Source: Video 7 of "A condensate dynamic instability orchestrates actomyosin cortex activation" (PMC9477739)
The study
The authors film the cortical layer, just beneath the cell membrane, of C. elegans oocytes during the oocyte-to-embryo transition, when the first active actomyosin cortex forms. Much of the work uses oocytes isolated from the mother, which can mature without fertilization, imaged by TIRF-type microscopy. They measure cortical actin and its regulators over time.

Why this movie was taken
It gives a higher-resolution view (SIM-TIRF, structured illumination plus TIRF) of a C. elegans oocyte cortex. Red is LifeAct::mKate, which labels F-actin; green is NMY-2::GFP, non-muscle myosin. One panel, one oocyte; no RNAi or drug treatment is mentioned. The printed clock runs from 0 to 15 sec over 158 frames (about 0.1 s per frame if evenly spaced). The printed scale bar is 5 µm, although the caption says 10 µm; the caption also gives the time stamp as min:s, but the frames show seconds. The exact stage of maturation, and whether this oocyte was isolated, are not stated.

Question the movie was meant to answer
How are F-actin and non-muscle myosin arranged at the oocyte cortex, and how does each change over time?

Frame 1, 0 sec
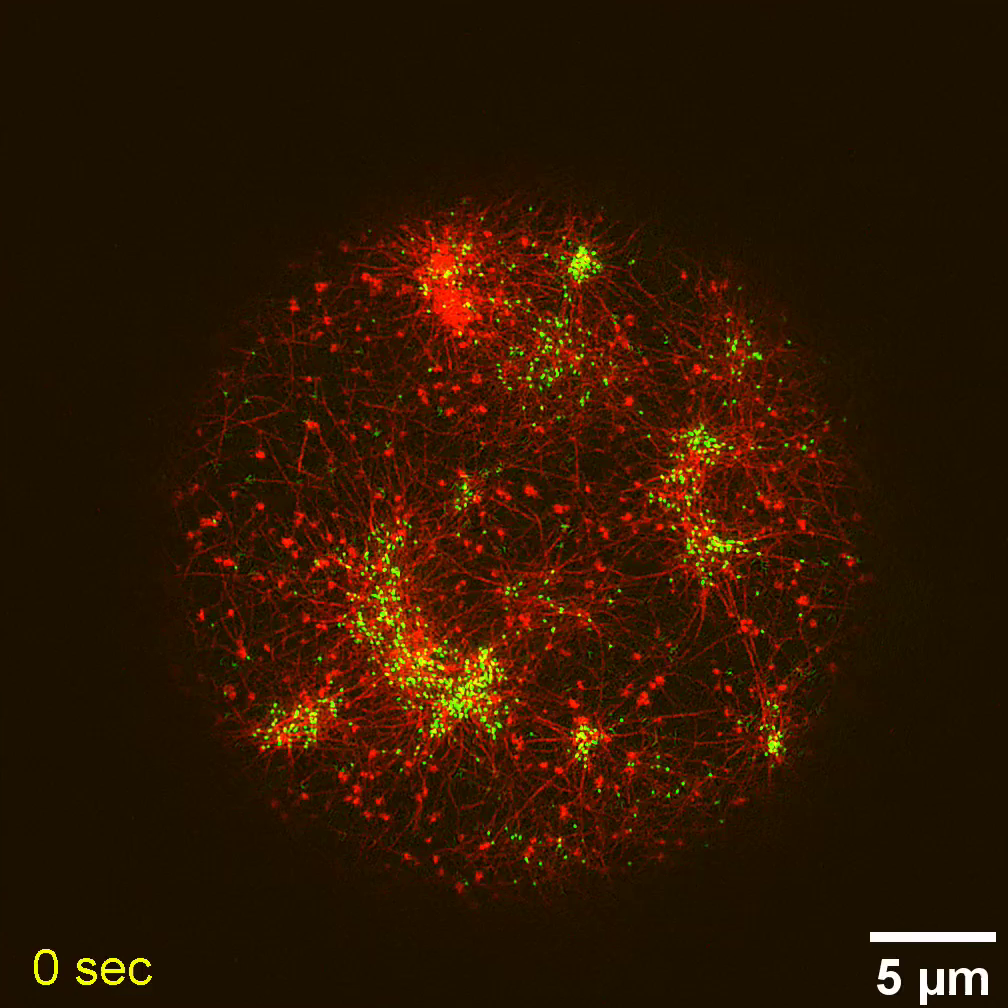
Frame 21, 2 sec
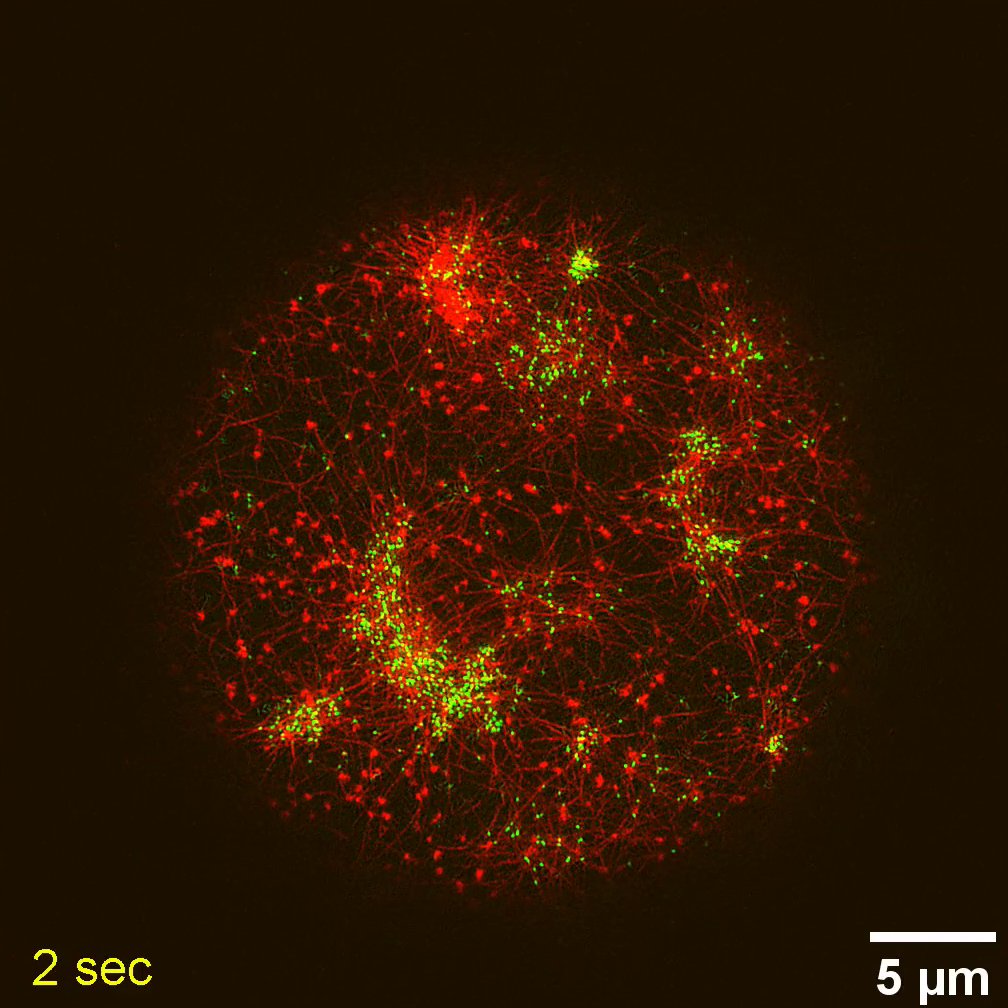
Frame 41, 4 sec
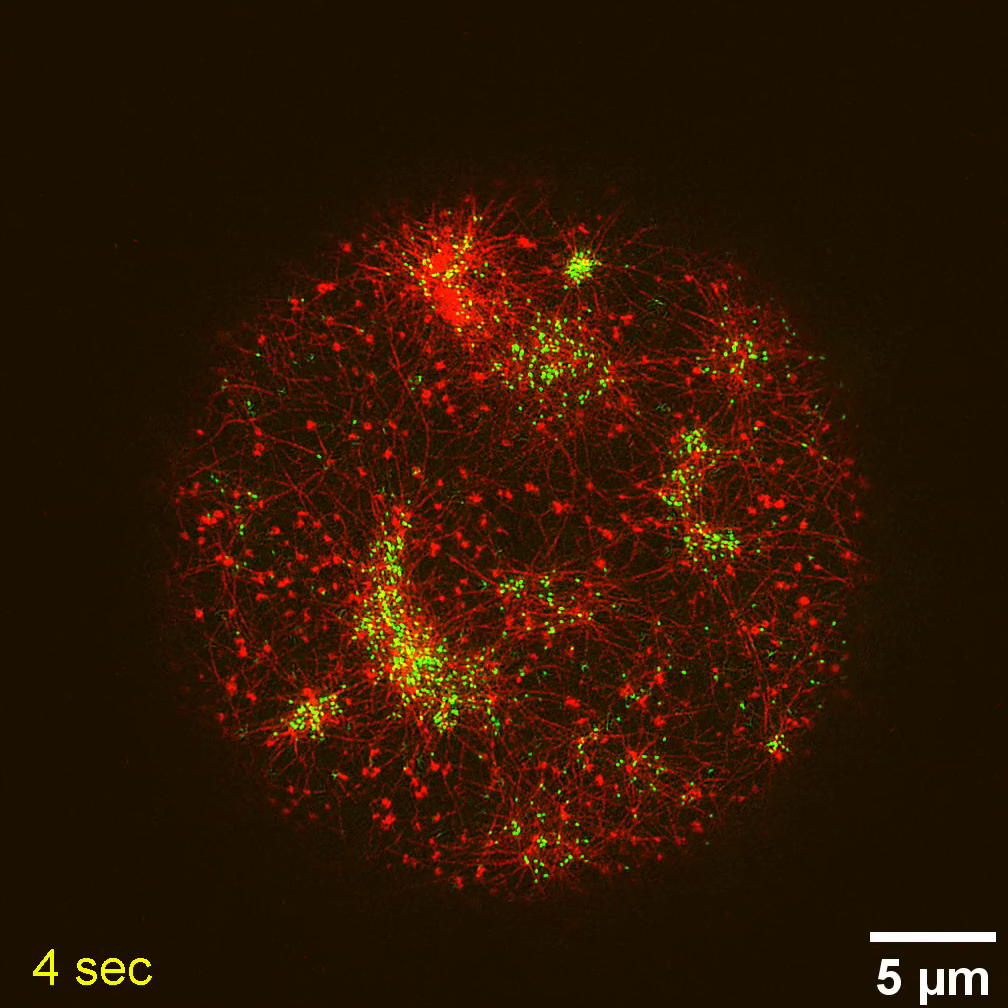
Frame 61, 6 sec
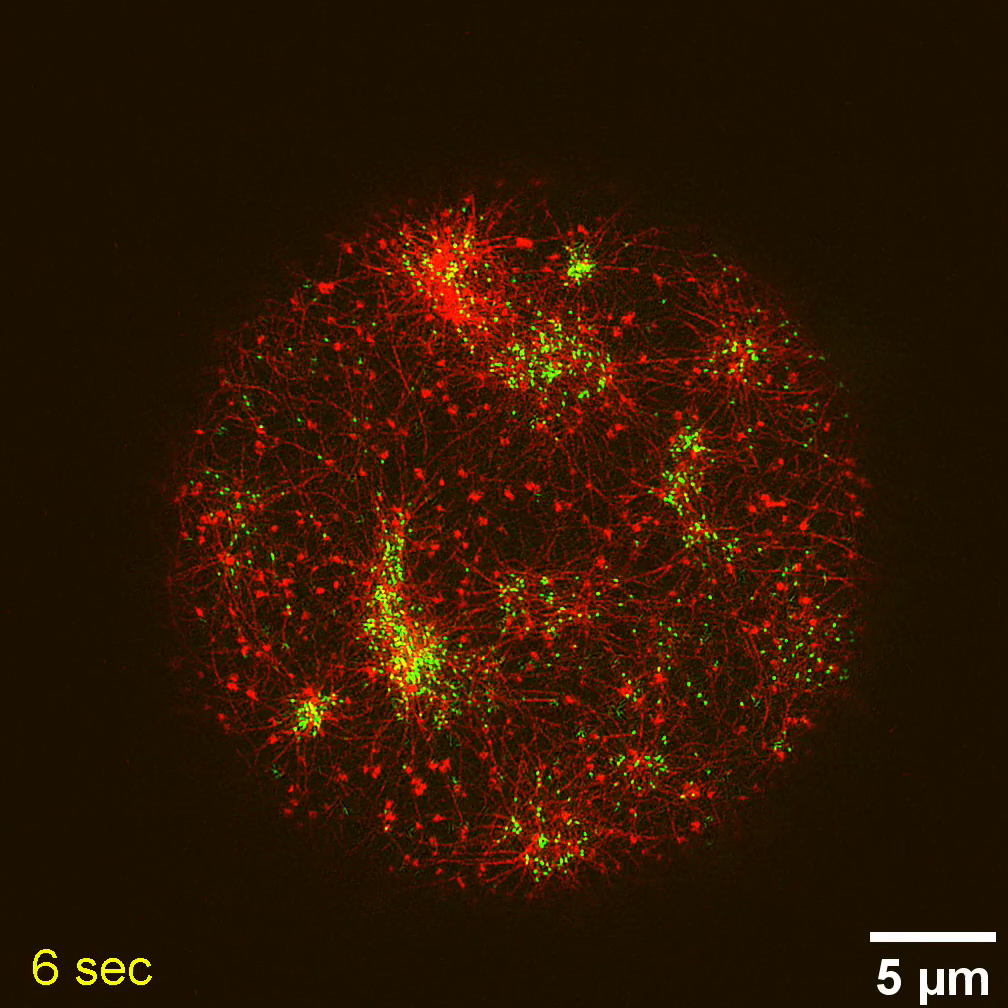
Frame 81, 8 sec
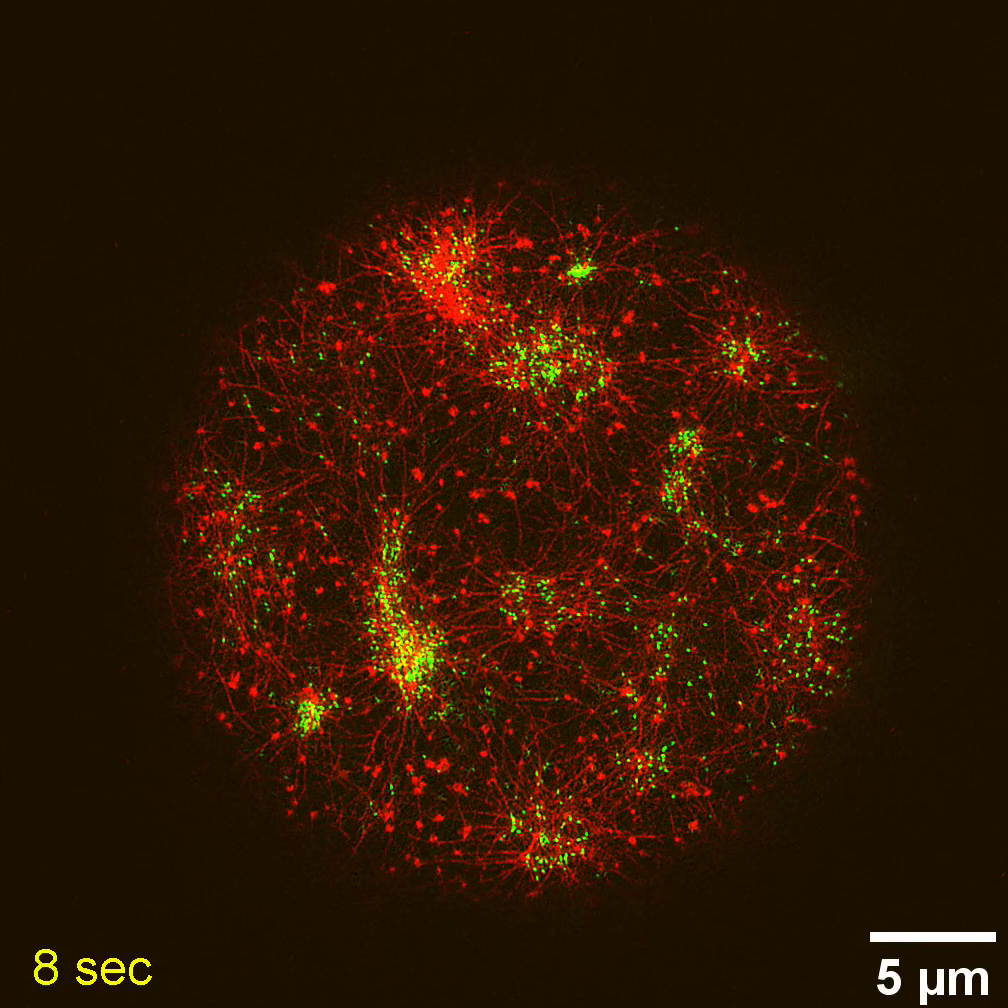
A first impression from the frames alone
One focus passes through almost a whole pulse (recruitment, compaction, fading) in about 15 s. Seen: at the start this focus holds only a few NMY-2 puncta on filaments spanning band and arc. It fills to two loose groups by about 6-8 s, draws into one rounded cluster on the band side by 9-11 s, and is a narrow remnant at 15 s. Its far-side group empties or disperses into the mesh. This weakens the summary's statement that no domain shows a whole cycle. The notes also use 'central focus' for two different foci: the one lost by 2 s lies nearer the actin-dense patch, while this one rises first and is the remnant in note 8. Inference: weak domains may run a shorter cycle than the roughly 30 s zygote period cited in the notes, so cycle length could depend on how much myosin a domain recruits.

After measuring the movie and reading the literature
Myosin focus: one half fades, other half densifies
In one worm egg cell, a small myosin focus roughly doubled in about 5 seconds, and then one half faded where it stood while the other half kept getting denser, so the focus as a whole did not complete a rise-and-fall pulse in the 15-second film.

Limits first: this is one focus in one oocyte. The tests that the cause needs (a RhoA marker, myosin turnover, perturbation) and the test that a size-duration rule needs (many whole pulses at fine sampling) cannot be run.

A C. elegans oocyte building its first active cortex gathers myosin into foci on an actin mesh. The first reader saw one small focus recruit, compact and almost fade in 15 s, and inferred that weak foci cycle faster than the zygote's roughly 30 s.

The recruitment is real. Myosin in the focus rises from 35 to 65 units in about 5 s at every threshold, and doubles without one, as two loose groups fill. Nearby empty cortex stays flat or darkens while other domains rise and fall independently, so a depth or scaling change does not explain it.

The two groups then part ways. The mid group falls to about a third of its peak. The upper band-side group goes on rising to the last second (11 to 29). The focus as a unit still holds about 80% of its peak at the end, having begun at about half. It has compacted, but has not finished a pulse.

Some measurements lean the other way. Masks that follow the bright outline end near half of their peak because they shed the thinning mid group. A search at fine scale (0.40-0.56 um) finds complete half-height cycles in parts of this focus, two or three of the 12-17 patches in the cell; at 1.12 um it finds none, although it recovers 31 of 40 injected pulses. So 'almost a whole pulse' describes the mid half, not the focus. Puncta also dim late, so some of the decline may be technical.

The mid myosin is not visibly carried to the other half. Measured flow is near zero, while an imposed 0.1 um/s shift is recovered well; most tracked puncta barely move, with a few faster ones at the edges. Local loss and local gain is the simplest reading. Why the halves differ is untested, and they could be two foci with separate timing.

In the one other myosin movie, SV2, foci mostly last tens to hundreds of seconds. Strong foci tend to last longer, but injected pulses and one failed window show that this may be partly bias.

The paper names contractile pulses in a legend and, in the parts read, plots no myosin foci. Pulsing NMY-2 foci are known from the zygote. This is a modest new case of a known behaviour; a shorter cycle is not supported.

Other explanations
1. Whole short pulse of the focus in 15 s (about 10%). For: moving masks and small-scale cycles in the mid group. Against: fixed-mask total, and band-side density highest at the end.
2. Mid myosin carried into the band-side cluster (about 10% as main cause). For: smaller spread late, inward movers on the outer band side. Against: near-zero flow with a working positive control.
3. Focus/TIRF depth, bleaching or scaling as cause of the rise (under 5%). Against: empty cortex flat or falling, neighbouring domains change in opposite directions, disc total within about 4%. For the late decline: dimming per punctum may add to it, so part of the decline could be technical.
4. Two separate foci with independent timing rather than one focus with two halves (about 25%; overlaps with the best explanation). Not separable with one case.

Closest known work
Nearest opened: PMC5354522 (Nishikawa 2017, passages). Same: NMY-2 foci assemble and disassemble, about 30 s autocorrelation time in the zygote. Differs: zygote, not oocyte; no split fate of one focus in the passages read. Left as new: only that one oocyte focus, at SIM resolution, loses one half in place while the other densifies.
PMC9000090 (model, passages): RhoA-actomyosin pulses contract to foci and disperse; theory.
PMC10569601 (passages): cortical NMY-2 in meiosis I oocytes; no focus cycle measured in the passages read.
PMC7043108 (review, passages): pulses in general.
Not opened: PMC6279378 (Michaux 2018; not in the open collection; known through its citation in PMC9000090), PMC4445457 (search opening only).

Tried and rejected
My first claim that 0 of 1264 sites complete a cycle was narrowed: sites overlap, one scale was used and no positive control was run; a check shows that cycles appear at finer scale. Drift-following widths in SV2 (median 232 s, 55% censored) walked onto neighbours; fixed-position widths recover injected 15, 30 and 60 s pulses at 15-17, 30 and 55-62 s. SV2 width counts against my reading: 11% at threshold 10 and 4% at threshold 20 were 15 s or less in the first window, at the noise and sampling limit; at threshold 30 the shortest was 16 s. A check returned nothing and was rerun as a check. Seven searches gave no paper on oocyte NMY-2 pulse length v amount.

